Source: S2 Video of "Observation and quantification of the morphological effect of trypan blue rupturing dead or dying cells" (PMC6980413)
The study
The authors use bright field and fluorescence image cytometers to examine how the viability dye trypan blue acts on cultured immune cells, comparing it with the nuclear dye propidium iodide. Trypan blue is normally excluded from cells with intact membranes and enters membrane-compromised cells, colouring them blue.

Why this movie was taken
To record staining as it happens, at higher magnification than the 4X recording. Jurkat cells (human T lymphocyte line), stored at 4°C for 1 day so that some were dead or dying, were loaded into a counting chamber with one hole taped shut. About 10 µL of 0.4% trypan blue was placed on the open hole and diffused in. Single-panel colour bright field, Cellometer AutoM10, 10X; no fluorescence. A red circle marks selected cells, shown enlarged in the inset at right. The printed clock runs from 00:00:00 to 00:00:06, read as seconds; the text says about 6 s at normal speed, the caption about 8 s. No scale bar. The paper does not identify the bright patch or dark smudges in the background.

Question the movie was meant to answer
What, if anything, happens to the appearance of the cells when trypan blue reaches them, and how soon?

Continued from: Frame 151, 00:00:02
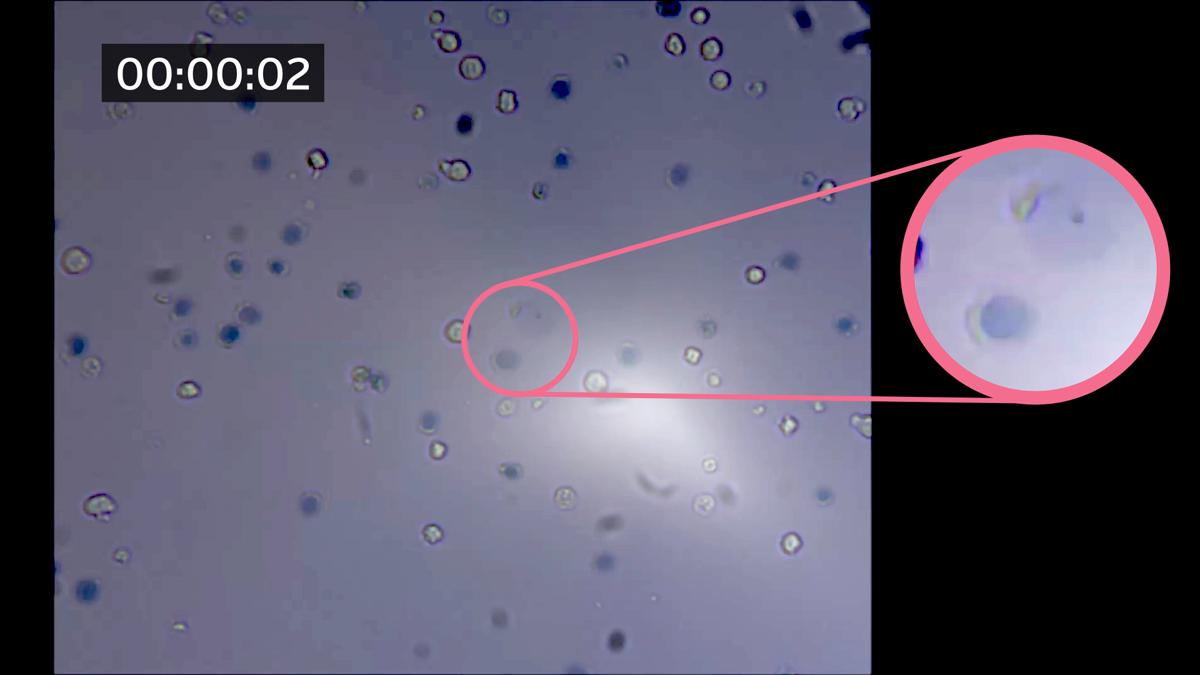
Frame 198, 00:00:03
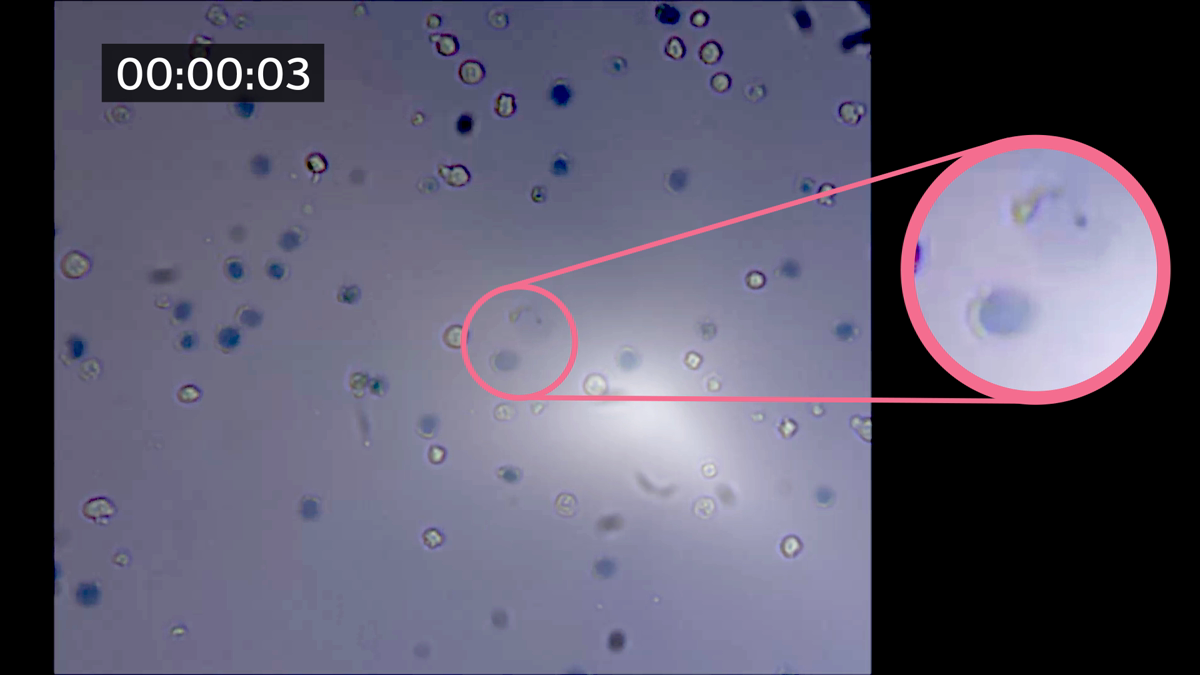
Trypan blue is still entering leaky cells two to three seconds into the recording. Over about 0.8 s, two bodies in the cluster left of the selected pair roughly double their dye signal, and the smaller partner in a touching group nearer the pair and a crisp-edged body near the upper edge begin to stain clearly. Some of their close neighbours had filled within half a second, so local dye supply alone does not explain the delay; these membranes probably had smaller leaks, or opened later. That crisp-edged body also shows that a refractile outline does not guarantee lasting exclusion, although most large refractile cells stay clear.

Uptake is again followed by expansion: a body that was dark and compact is becoming broader, paler and more even. The irregular selected cell keeps its speck, its refractile remnant and a very faint haze, which fits a sparse mesh of chromatin or aggregated protein, though neither is labelled. The lower selected cell keeps its evenly tinted body and pale crescent, so its remaining dye-bound contents are held in place for now.

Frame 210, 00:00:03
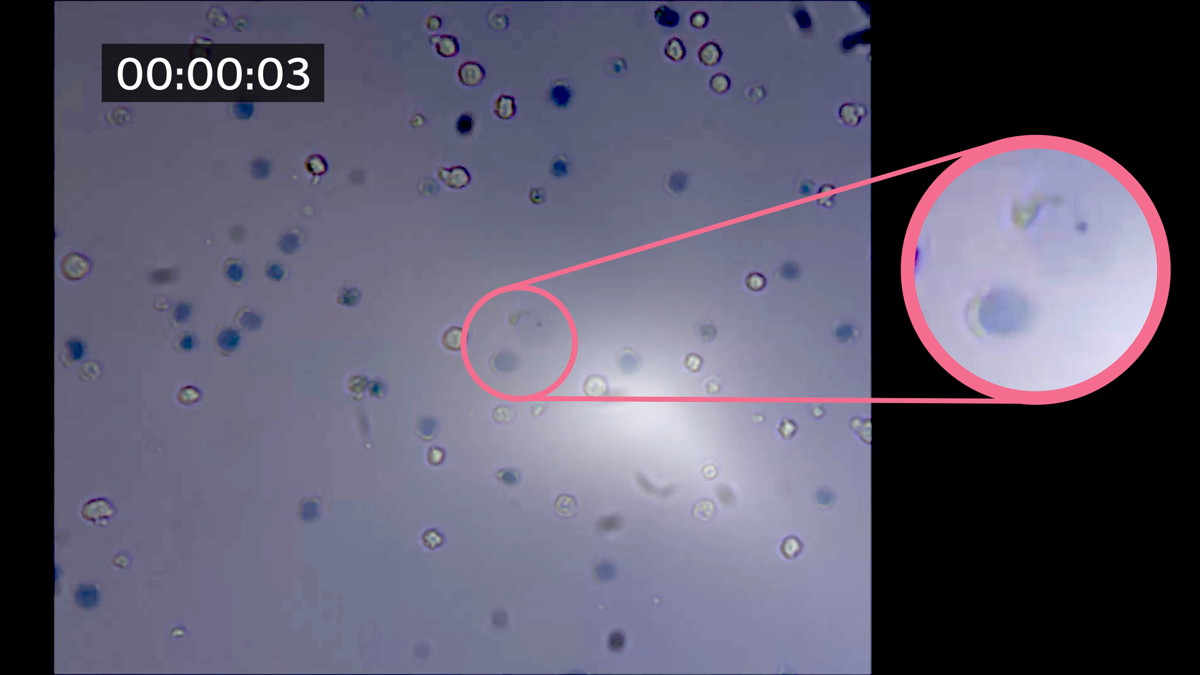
The leaky cells still filling gain a little more dye over this fifth of a second, most clearly two in the cluster left of the selected pair, and the large refractile cells still exclude trypan blue. In the irregular selected cell, the speck and refractile remnant persist while the very faint haze thins slightly. The speck's persistence fits a compact, dye-binding aggregate, perhaps condensed chromatin or protein, rather than dissolved contents.

The lower selected cell keeps its evenly tinted body and pale crescent, so being permeable to dye has not led to rapid dispersal here. Its contents are probably held by a residual nuclear or cytoskeletal scaffold. The pair now shows two outcomes under nearly the same dye exposure, one cell almost invisible and one still stained. Structural strength may differ between the cells, or the lower one may be at an earlier stage; neither shows whether trypan blue caused the loss.

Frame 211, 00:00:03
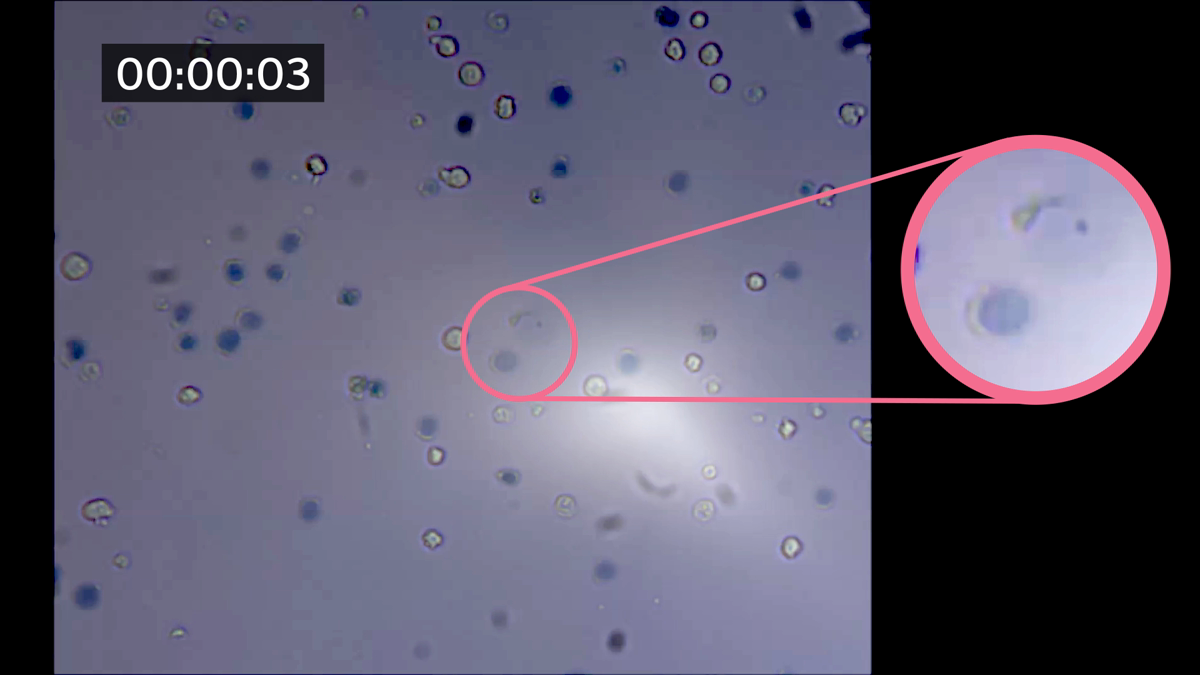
The cells show no resolvable change, since only about a sixtieth of a second passes and the small differences in smoothness come with a refresh of the recording.

The refreshed picture shows where the population stands at about 3.5 s: the cells are at different stages of one sequence rather than at rest. Some are dark and compact, still filling; others are broad, pale and even. One body to the left now covers about twice the stained area it had a second earlier with nearly the same total dye, so its dye-bound contents have expanded rather than escaped.

In the selected pair, the irregular cell's refractile remnant keeps a thin extension, with only a trace of haze near the speck. The remnant takes up little visible dye, so it may be membrane or protein-poor debris, whereas the speck still binds dye. The lower cell keeps its stained body and crescent. Most large refractile cells still exclude dye.

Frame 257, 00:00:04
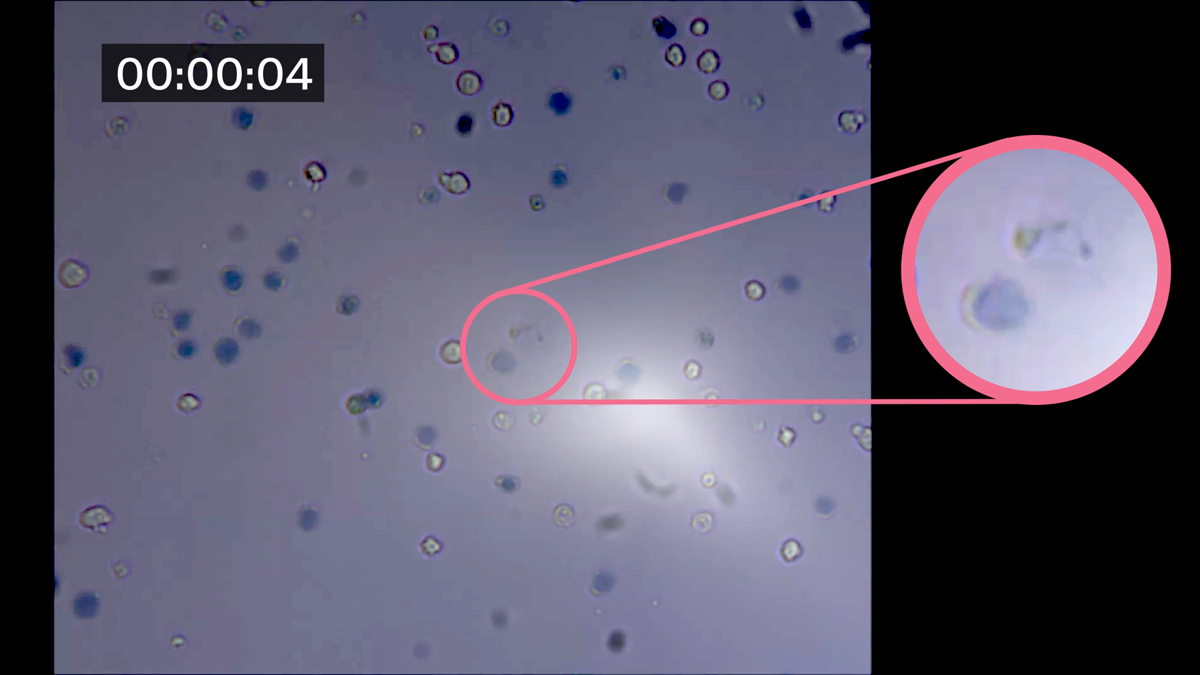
Late-staining cells keep filling, so membrane-compromised cells are still being revealed after four seconds. Over about 0.8 s, a body in the cluster left of the selected pair gains roughly 40% more dye signal, and the already stained partner in the touching doublet gains over 70%. The refractile member of that doublet loses its bright interior, while a small round body attached below it disappears from view. Rolling of the group probably contributes, but its interior also shifts slightly toward the dye tint, so it may be starting to take up trypan blue, which would mean a slow leak or a late membrane failure.

In the irregular selected cell, the remnant's thin extension becomes more distinct and arches toward the speck, which changes from a dot to a short streak. A strand of membrane, cytoskeleton or chromatin could link them as parts of one collapsed ghost, although a small focus shift could do the same. The haze continues to thin. The lower selected cell keeps its dyed body and pale crescent, and most large refractile cells still exclude dye.

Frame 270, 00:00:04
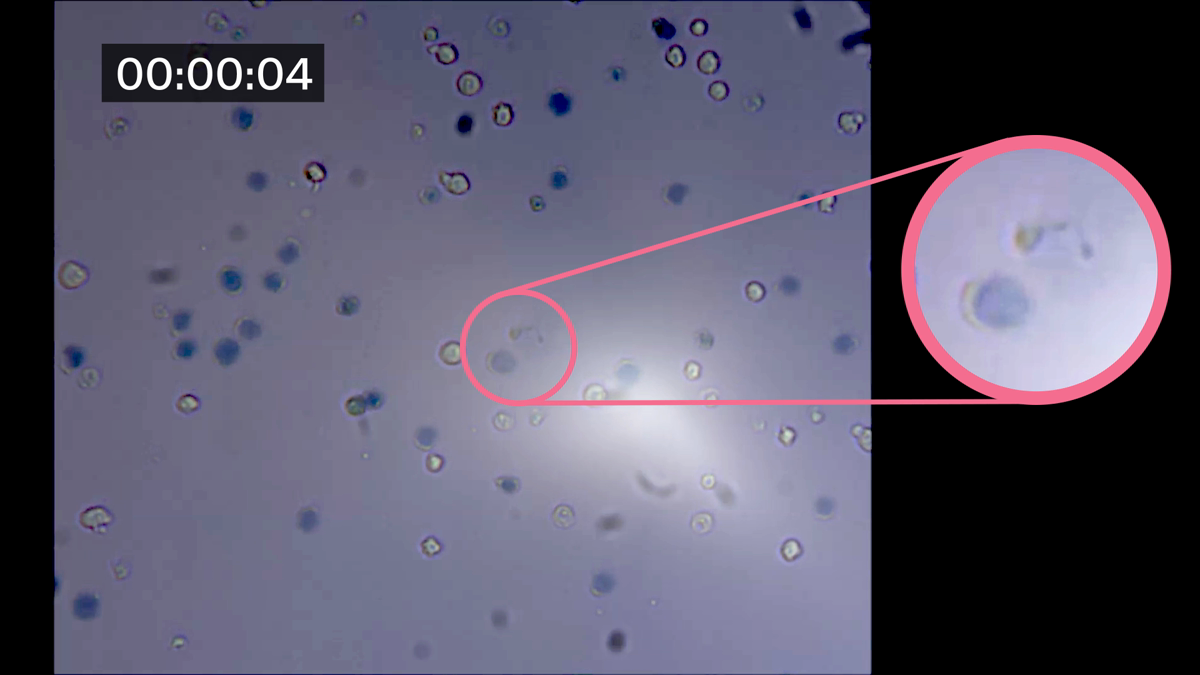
The cells show no clear new staining or breakdown over this fifth of a second, too short an interval to tell slow uptake from none. In the irregular selected cell, the thin strand still arches from the refractile remnant toward the streak-like speck. Loose debris would be free to separate or turn independently, so this modestly supports a single collapsed ghost, perhaps held by membrane, cytoskeleton or chromatin, although so brief a test with little flow is weak.

The lower selected cell keeps its dye-tinted body and pale crescent, with no measurable leakage. In the doublet to the left, the recently darkened member stays dark beside its stained partner. That makes a passing flicker less likely, but its own trypan blue uptake remains unproven against rolling or overlap. Most large refractile cells still exclude the dye, with no sign yet that several seconds of exposure has opened their membranes.

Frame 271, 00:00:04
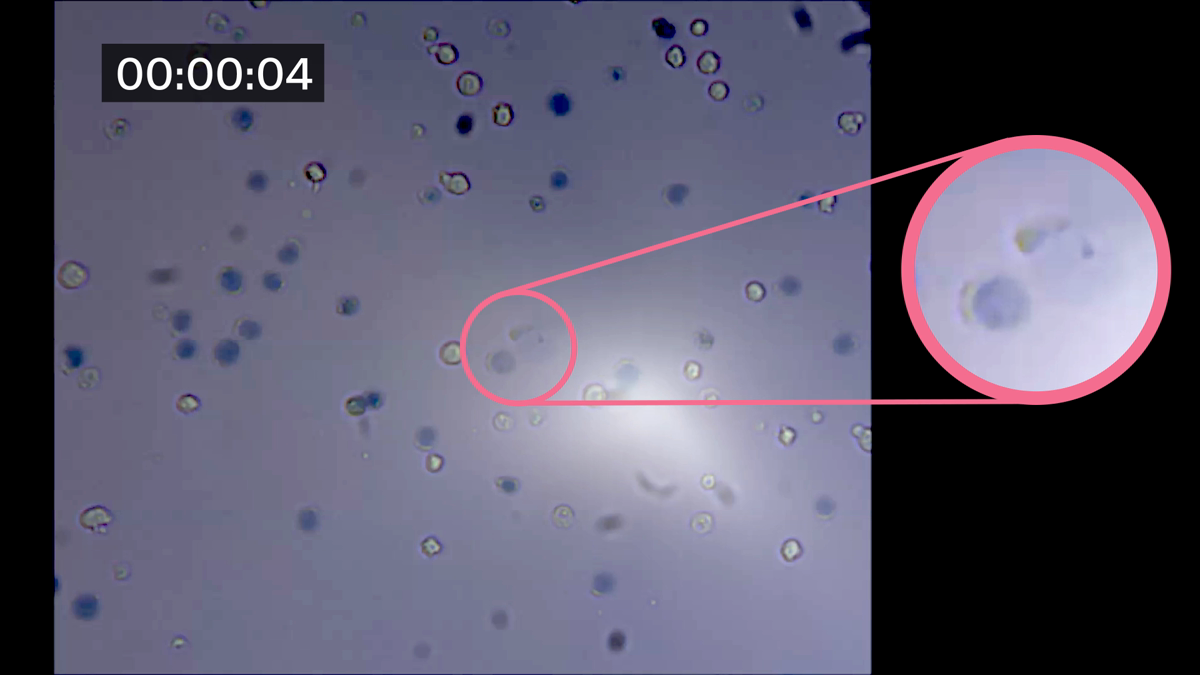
The cells show no resolvable change, because only about a sixtieth of a second passes and the sudden softening of the strand, the speck and several stained cells comes with a refresh of the whole recording. The apparent loss of the strand between the remnant and the speck is therefore no evidence that membrane or chromatin retracted, and the strand itself is too faint to establish that the two are linked.

The refreshed picture shows the irregular selected cell at about 4.5 s with less than half the dye haze it held a second earlier, so slow loss has continued around a persisting speck and remnant. The lower selected cell has kept nearly all its dye over the same second, with its pale crescent. Left of the pair, two late-staining bodies have broadened over that second while keeping or gaining dye, the same expansion that earlier cells showed. Most large refractile cells still exclude trypan blue.

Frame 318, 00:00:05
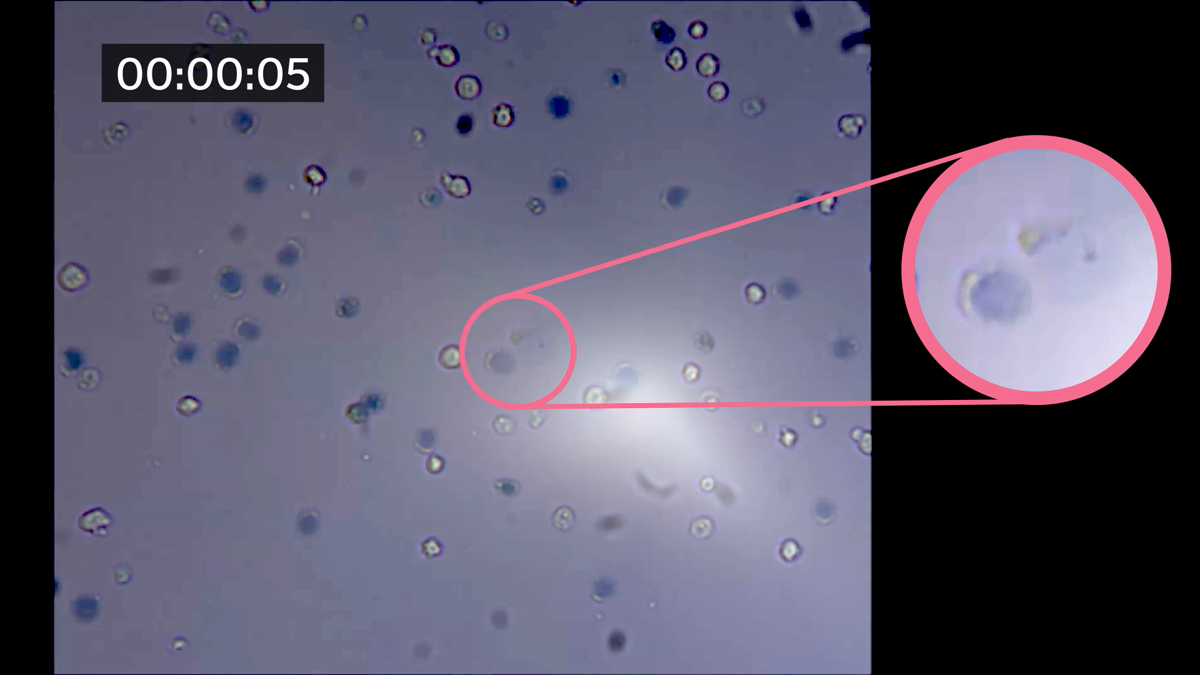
Staining and expansion continue at different stages in different cells over about 0.8 s. A small body near the upper edge, crisp and unstained at first, deepens further, so its membrane still admits dye about five seconds into the recording. Late-stained bodies left of the selected pair soften and pale a little without losing much total dye, as though their dye-bound contents are swelling. The dark member of the touching doublet becomes slightly more dye-tinted inside, which favours slow uptake, though rolling still contributes.

In the irregular selected cell, the refractile remnant keeps its short arched extension and the speck pales slightly. Their outlines vary with focus and image flicker, so whether the pieces are linked remains open.

The lower selected cell keeps its dyed body, and its pale crescent stands out slightly more along the same side. A slight separation of the stained body, perhaps the nucleus, from residual cytoplasm or membrane is possible, but a small focus change would do the same, since several stained neighbours also show their rims more clearly. Most large refractile cells still exclude trypan blue.

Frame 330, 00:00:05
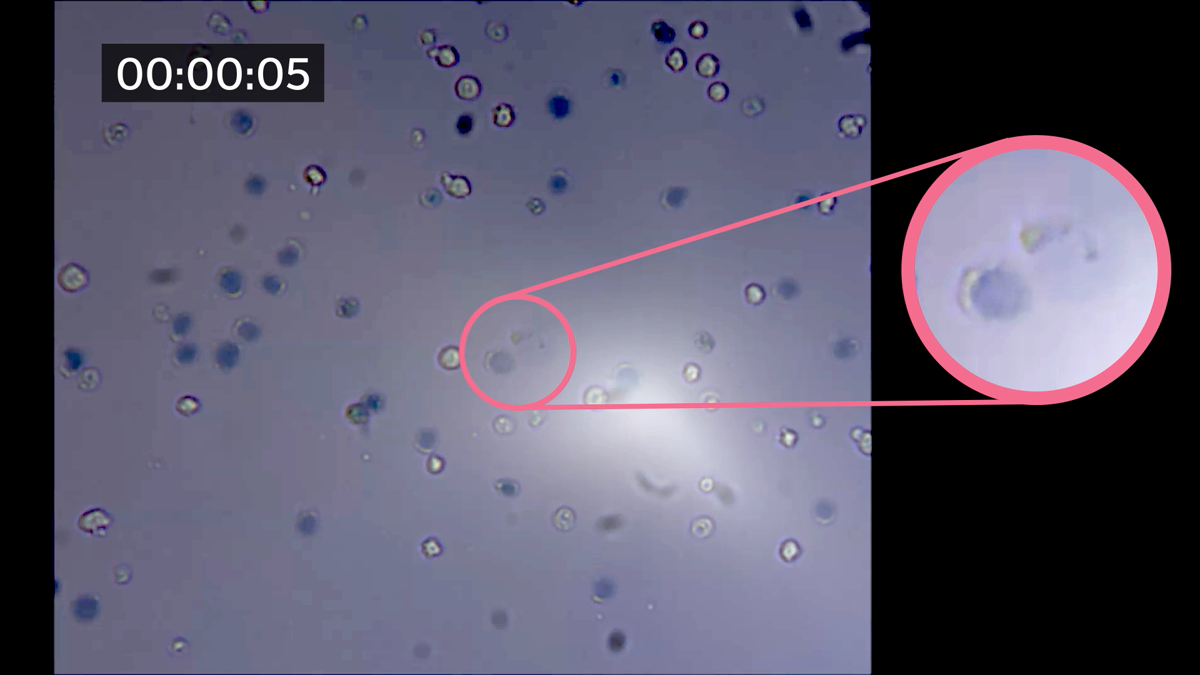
The cells show no clear new event over this fifth of a second, although late cells such as the small body near the upper edge are still gaining dye slowly. In the lower selected cell, the dyed body keeps its size and tint and its pale crescent neither widens nor detaches, so separation of the stained body from residual cytoplasm or membrane gains no support here. The retained dye is probably bound to protein in a residual scaffold, since freely dissolved protein should have spread visibly over the preceding seconds.

In the irregular cell, the refractile remnant and the speck persist, with only flicker-sized changes in the speck's shape, so a hidden link between them remains untested. The darkened doublet member changes too little in this time to test its uptake. Most large refractile cells still exclude trypan blue. The split between leaky and intact cells was not fixed in the first seconds, however: a few smaller cells that looked crisp at the start have since stained.

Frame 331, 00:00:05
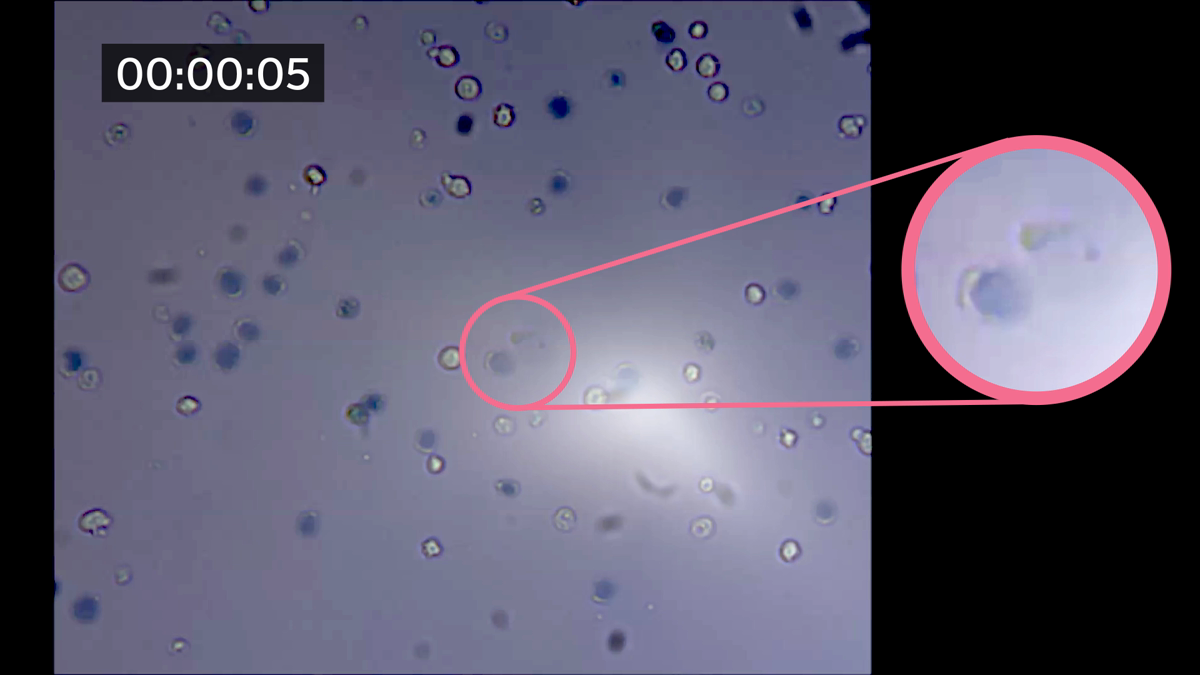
The cells show no resolvable change, since only about a sixtieth of a second passes and the slight smoothing of several stained cells comes with a refresh of the recording. The blurring of the remnant's extension and the speck's return to a dot are therefore poor evidence for a strand being lost or rebuilt.

At about 5.5 s the lower selected cell still holds its dye-tinted body and pale crescent, consistent with trypan blue bound to retained protein, while the irregular cell is reduced to its remnant, its speck and almost no haze. Large refractile cells still exclude dye, which shows that their membranes remain a barrier, not that they are healthy: a cell stressed by cold storage can be dying before its membrane opens.

